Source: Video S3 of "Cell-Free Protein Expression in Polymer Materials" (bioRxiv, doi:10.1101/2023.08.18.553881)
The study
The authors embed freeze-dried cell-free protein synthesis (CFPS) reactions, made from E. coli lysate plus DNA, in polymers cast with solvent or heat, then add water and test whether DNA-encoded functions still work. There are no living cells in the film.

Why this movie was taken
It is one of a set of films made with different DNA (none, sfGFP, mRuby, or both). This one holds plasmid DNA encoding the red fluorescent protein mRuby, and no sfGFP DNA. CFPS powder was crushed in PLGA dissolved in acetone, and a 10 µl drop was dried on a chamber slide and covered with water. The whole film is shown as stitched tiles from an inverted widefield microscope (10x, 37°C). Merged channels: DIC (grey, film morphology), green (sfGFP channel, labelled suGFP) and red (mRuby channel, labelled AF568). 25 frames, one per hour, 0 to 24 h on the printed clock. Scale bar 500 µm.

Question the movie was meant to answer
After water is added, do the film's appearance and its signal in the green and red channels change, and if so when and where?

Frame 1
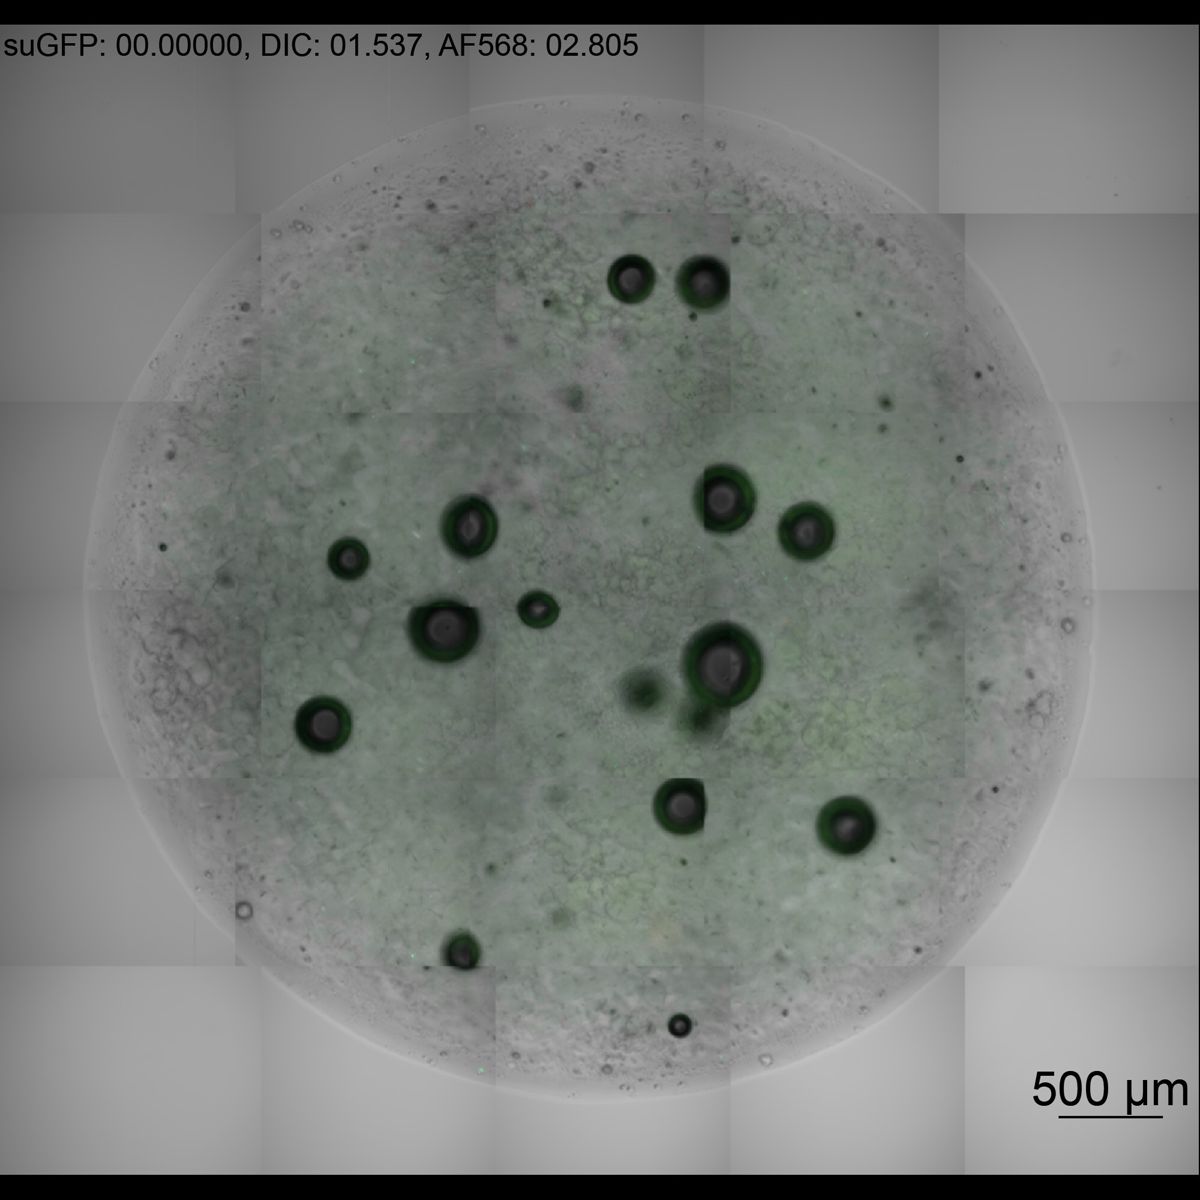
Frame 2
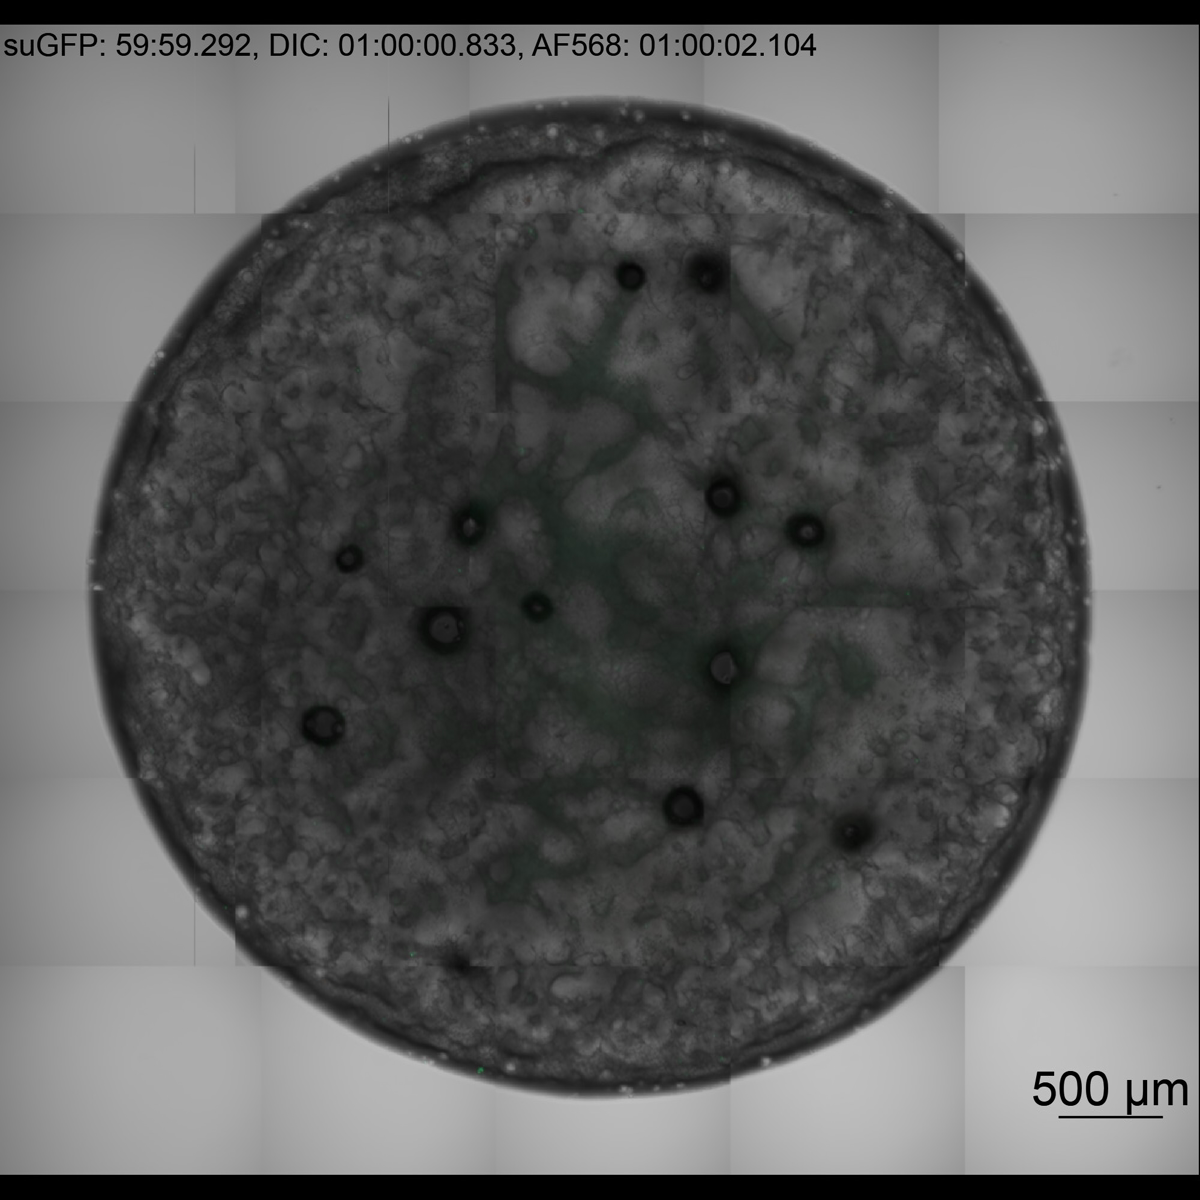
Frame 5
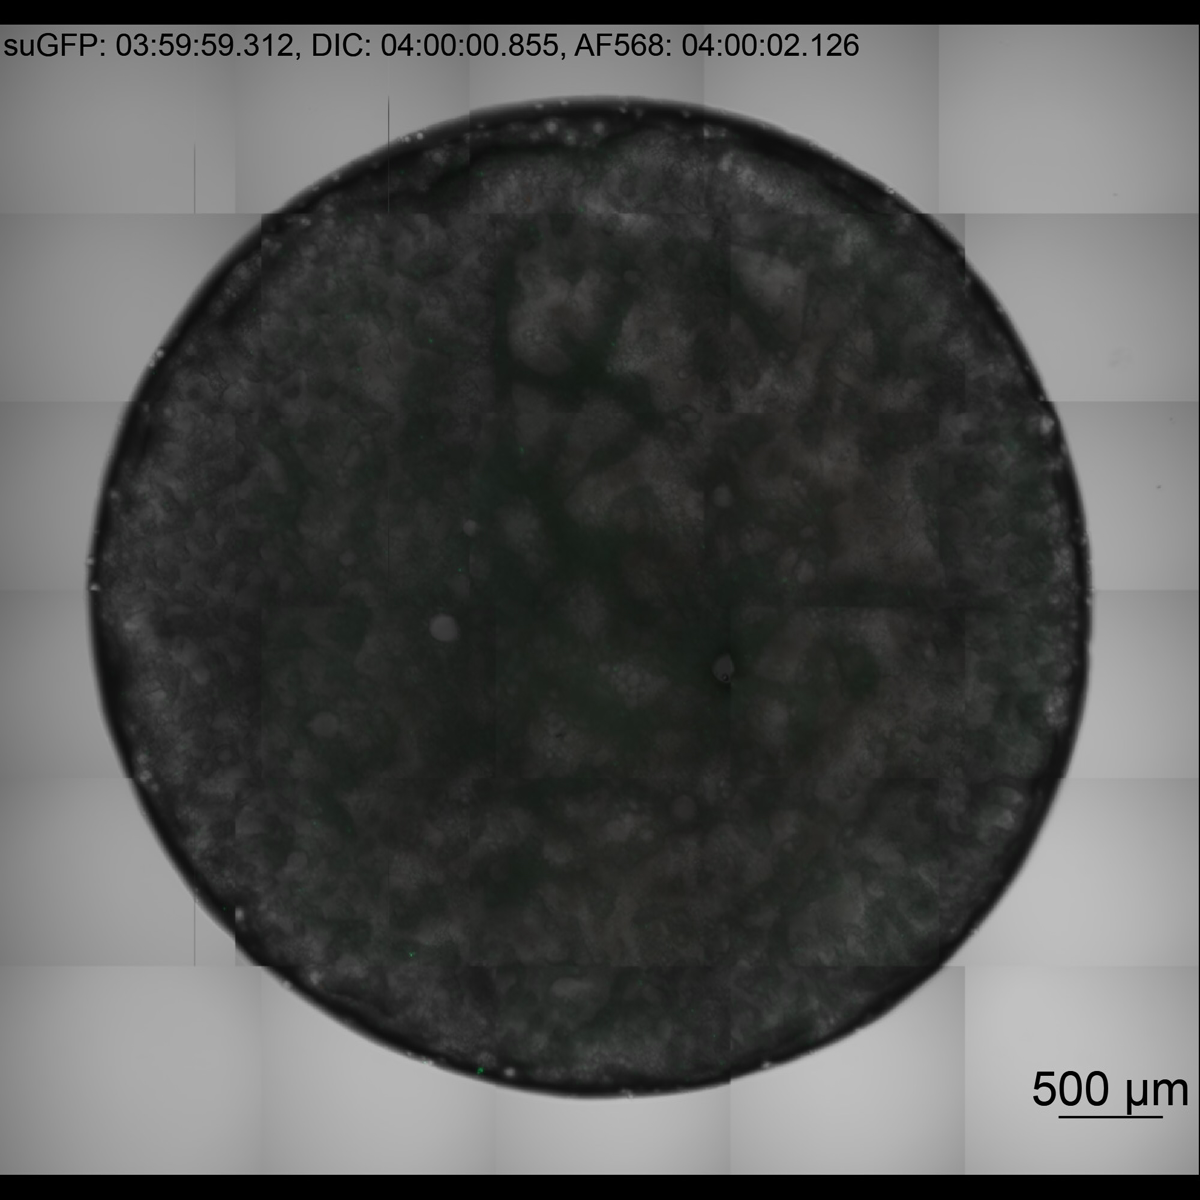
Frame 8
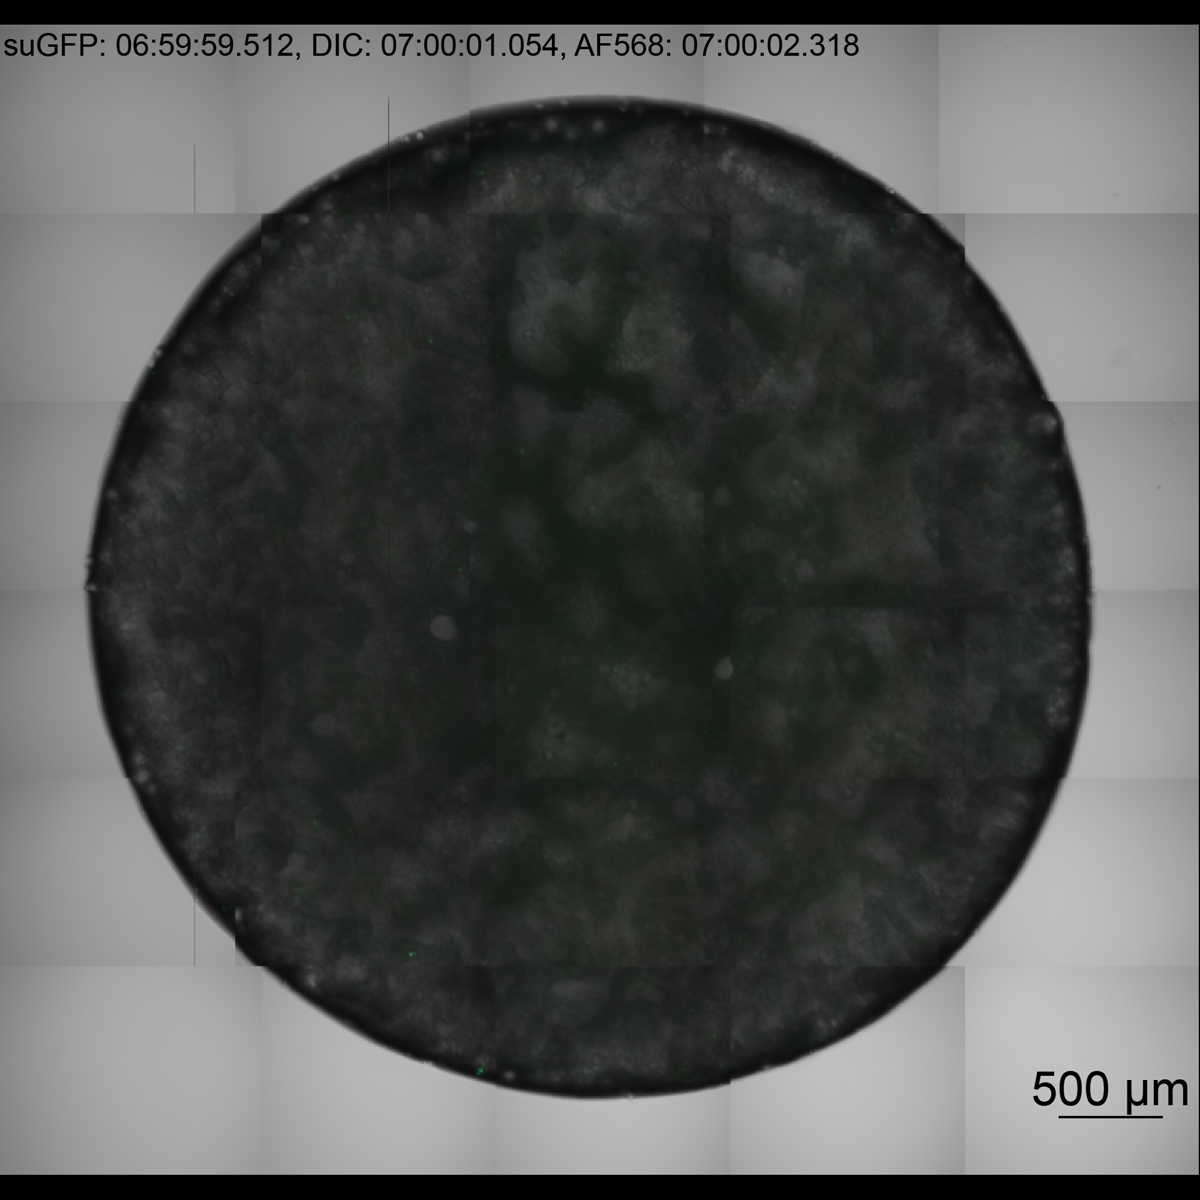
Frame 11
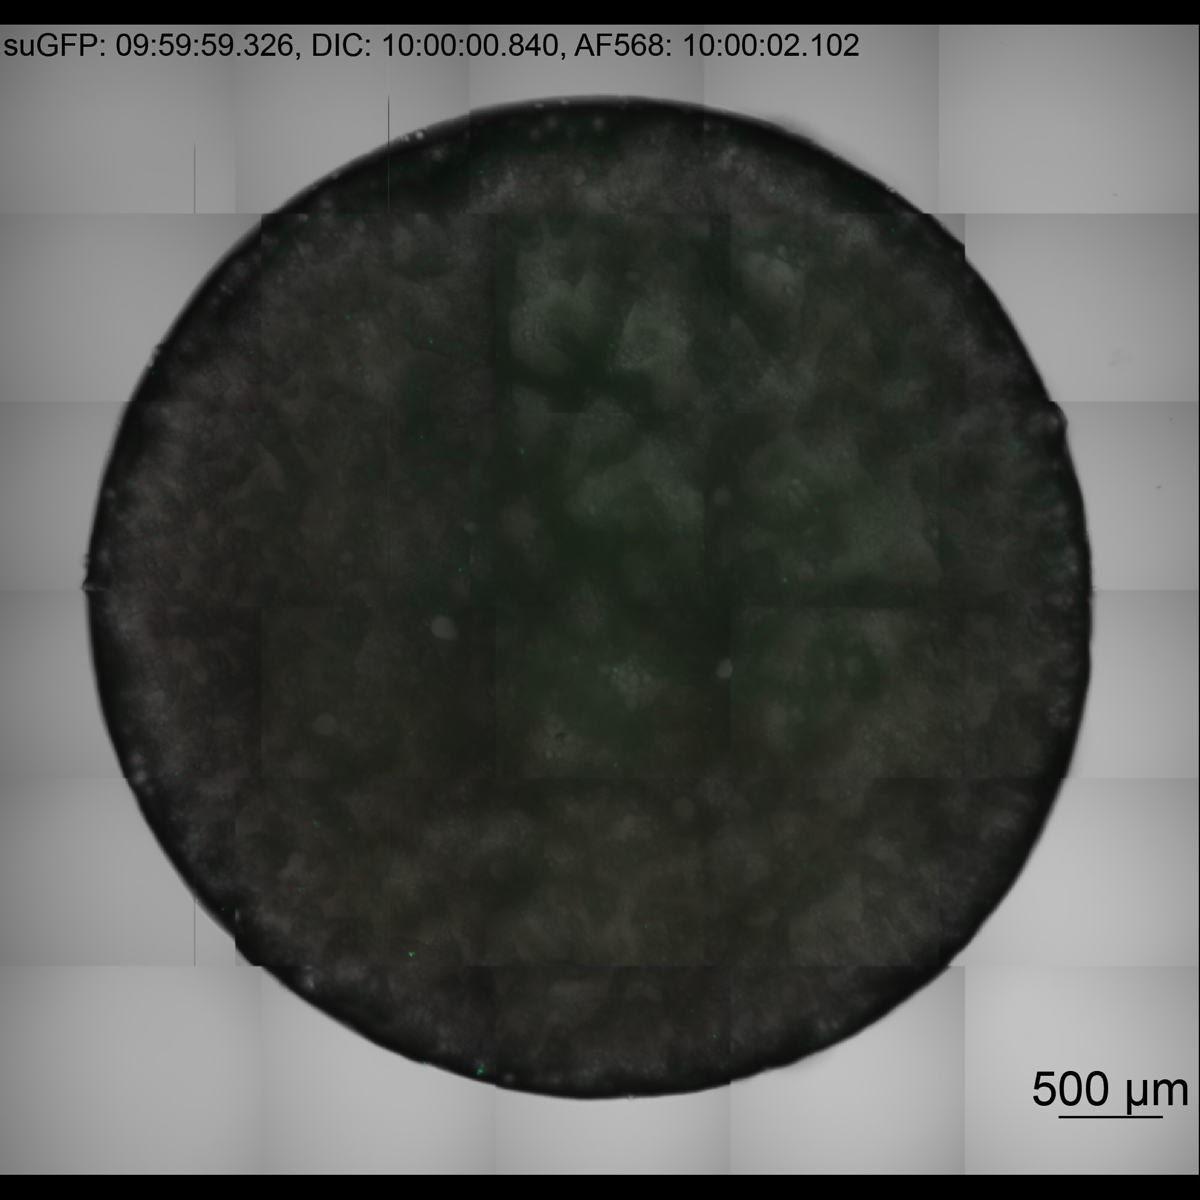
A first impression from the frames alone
The sfGFP-channel background falls and recovers, possibly reporting a redox cycle that gates mRuby maturation. Most of the diffuse sfGFP-channel background is lost within 1 h. It returns slowly, rises fastest at about 8-10 h as mRuby takes off, then levels. No sfGFP gene is present and the notes report the same late rise without DNA. Flavins fluoresce mainly when oxidized, so one reading is that rewetted lysate respires and reduces its flavins, then runs down, letting oxygen return and flavins reoxidize. A DsRed-type chromophore such as mRuby's needs more oxidation than that of sfGFP, so low oxygen might allow early sfGFP yet delay mRuby. This would explain the lag and the near film-wide synchrony together. The early fall could instead be scattering by the newly opaque film or leakage of lysate; scattering alone does not predict the recovery, because the film stays dark.

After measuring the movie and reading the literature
Film's green background dips, then returns
When water turns these dried cell-extract films cloudy, their faint green glow drops within an hour and climbs back over about twelve hours even with no gene added, a curve the paper already plots; its timing does not track the red protein as an oxygen switch should, but what causes the drop and the return was not tested.

What could not be tested comes first: there is no oxygen measurement, spectrum, inhibitor or polymer-only fluorescence film, so every cause below is inferred.

These films contain E. coli lysate and no living cells by design. Without the sfGFP gene, green glow should come from lysate, polymer or optics. The first reader saw it vanish and return and proposed that lysate uses up oxygen, flavins go dark, oxygen returns, and mRuby then matures.

The dip and return are seen. After separating the merged colours, green falls in the first hour in 4 of 4 movies (310 of 312 blocks in the mRuby film) and is above its low point at 12 h in every block of the three regions without sfGFP DNA. Return to 80% of the start is reached in 184 of 312 mRuby-film blocks, 297 of 307 no-DNA and 46 of 49 two-colour blocks. Display clipping exaggerates the dip. Because the no-DNA film recovers, neither mRuby nor added DNA is needed.

For the fall, wetting is simpler than flavin reduction. Transmitted light halves, and the red channel, where flavins should not be excited, loses most of its displayed signal in 4 of 5 regions. In the fifth, the two-colour sfGFP lobe, 69% of red remains. Also against simple scattering, blocks that darkened most did not lose most green.

The gate fails its most direct timing test, though only indirectly and in one film. In the two-colour mRuby lobe red starts before the green step in 48 of 49 blocks; spill from the neighbouring sfGFP lobe is possible. In the main film the order is mixed: red first in 139 of 312, same hour in 128, green first in 45, although half-step times put green ahead of red. sfGFP, which also needs oxygen, is above 80% of maximum by 8 h in 316 of 316 blocks and bursts at 8-11 h in none.

Some results favour the first reader. mRuby is later than a 2.8 h half-maturation predicts: 10.0 h against 3.7 h for 10%. The green step is slightly earlier at the rim. Both step and mRuby are later in the two-colour film. The authors' slow-maturation reading is probably part of the lag, not all of it.

The source paper already plots the dip and recovery with the no-DNA control (Fig 3E) but does not discuss it in the passages read. A plant-lysate study considered a maturation burst on oxygen return and did not see one. The observation is real and in print; the redox gate is not supported; the cause of the recovery is open.

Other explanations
A. Redox cycle gating mRuby (first reader), about 7%.
For: the no-DNA green step (277 of 307 blocks: 72 at h8... to h10 with 10 earlier, see below) lies close to mRuby onset in the sister film. Exact hours, a check: h7 10, h8 72, h9 105, h10 104, h11 12. mRuby is later than simple maturation predicts and reaches 10% at 9.7-10.5 h in most blocks (5th-95th percentile). In the two-colour film the later green step (mostly h12-h13) and the mRuby 50% time (16.3 h vs 13.0 h; still rising at 24 h) are both later than in the single film. The green step is slightly earlier at the rim (8.0 vs 8.9 h main; 8.4-8.6 vs 9.1 h no-DNA), as inward oxygen diffusion might give.
Against: (i) in the two-colour mRuby lobe, red rises more than 1 unit before the green step in 48 of 49 blocks, same hour in 1, after in 0; median green change h7-h10 is only 0.44. Limit: an earlier green rise at h2-h5 exists there, the step search starts at h7, and sfGFP may spill in. (ii) In the main film red comes before the step in 139 of 312 blocks, in the same hour in 128 and after it in 45: no fixed green-first order. This threshold-based count corrects my earlier view that green clearly leads; half-step times (about 8.5 h) versus red 10% (10.1 h) do put green first. (iii) sfGFP, which also needs oxygen, rises by h3 in 316 of 316 blocks and is at least 80% of its maximum by h8 in 316 of 316; its fastest hour falls in h8-11 in 0 of 316. Limit: sfGFP may need less oxygen, as the first reader said. (iv) Local green and red timing are not positively linked (rho -0.18, p 0.17, n=62; -0.30 after radius); low power. (v) mRuby timing is flat with radius, 10.05-10.30 h.
B. New autofluorescent product in wet lysate (oxidation, browning, freed flavin), about 45% for the recovery. For: no-DNA green overshoots h0 and red later rises 1.8 to 10.0; damp powder yellows. Against: does not predict a step. Untested.
C. Optics or swelling, about 25% for the recovery. Transmitted light falls smoothly through the step. Untested.
D. Bacterial growth, about 15%. Sigmoid timing would fit; no direct evidence. Untested.
E. Instrument drift, under 5%: step timing differs between films.
F. Red-LUT colour bleed explains part of the raw late G-B rise, not the h1-h9 recovery.

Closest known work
Nearest for the observation: the source preprint 10.1101/2023.08.18.553881 (opened): same films, dip and recovery plotted, no mechanism. Left as new: only the hour-scale step, its difference between films and its order relative to mRuby, all from one film per condition.
Nearest for the idea: PMC12398971 (opened, passages): oxygen transfer, NADH fluorescence and eYFP followed together in a tobacco lysate; a burst of maturation as oxygen returns was considered and not seen. Differs: plant lysate with mitochondria, NADH not flavin, eYFP not mRuby, no polymer.
PMC7160232 (opened, passages): E. coli cell-free sfGFP under set oxygen, about 2% the reported minimum for synthesis. No background fluorescence or mRuby in the passages read.
PMC2633614 (opened, passages): mRuby half-maturation 2.8 h at 37 C; the construct here is mRuby2, so only a guide.
PMC6092379 (opened, passages): green autofluorescence of stressed live E. coli, flavins likely the main source. Differs: living cells.

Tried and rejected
Raw G-B as a green measure: the red LUT adds green and the green LUT adds blue. Local scattering test: wrong direction. 'Red falls by the same share everywhere': narrowed to 4 of 5 regions. 'Green leads red in the main film': narrowed, since the block count is mixed. Serial maturation driven by the sfGFP curve does not reproduce mRuby well, so maturation alone is not claimed. Block timing of green vs red: no positive link. Rim-first step kept as weak evidence for the redox idea. Ten searches were not used up; eight were run and none returned a report of a flavin-redox gate on mRuby in cell-free lysate (PMC titles and abstracts only).

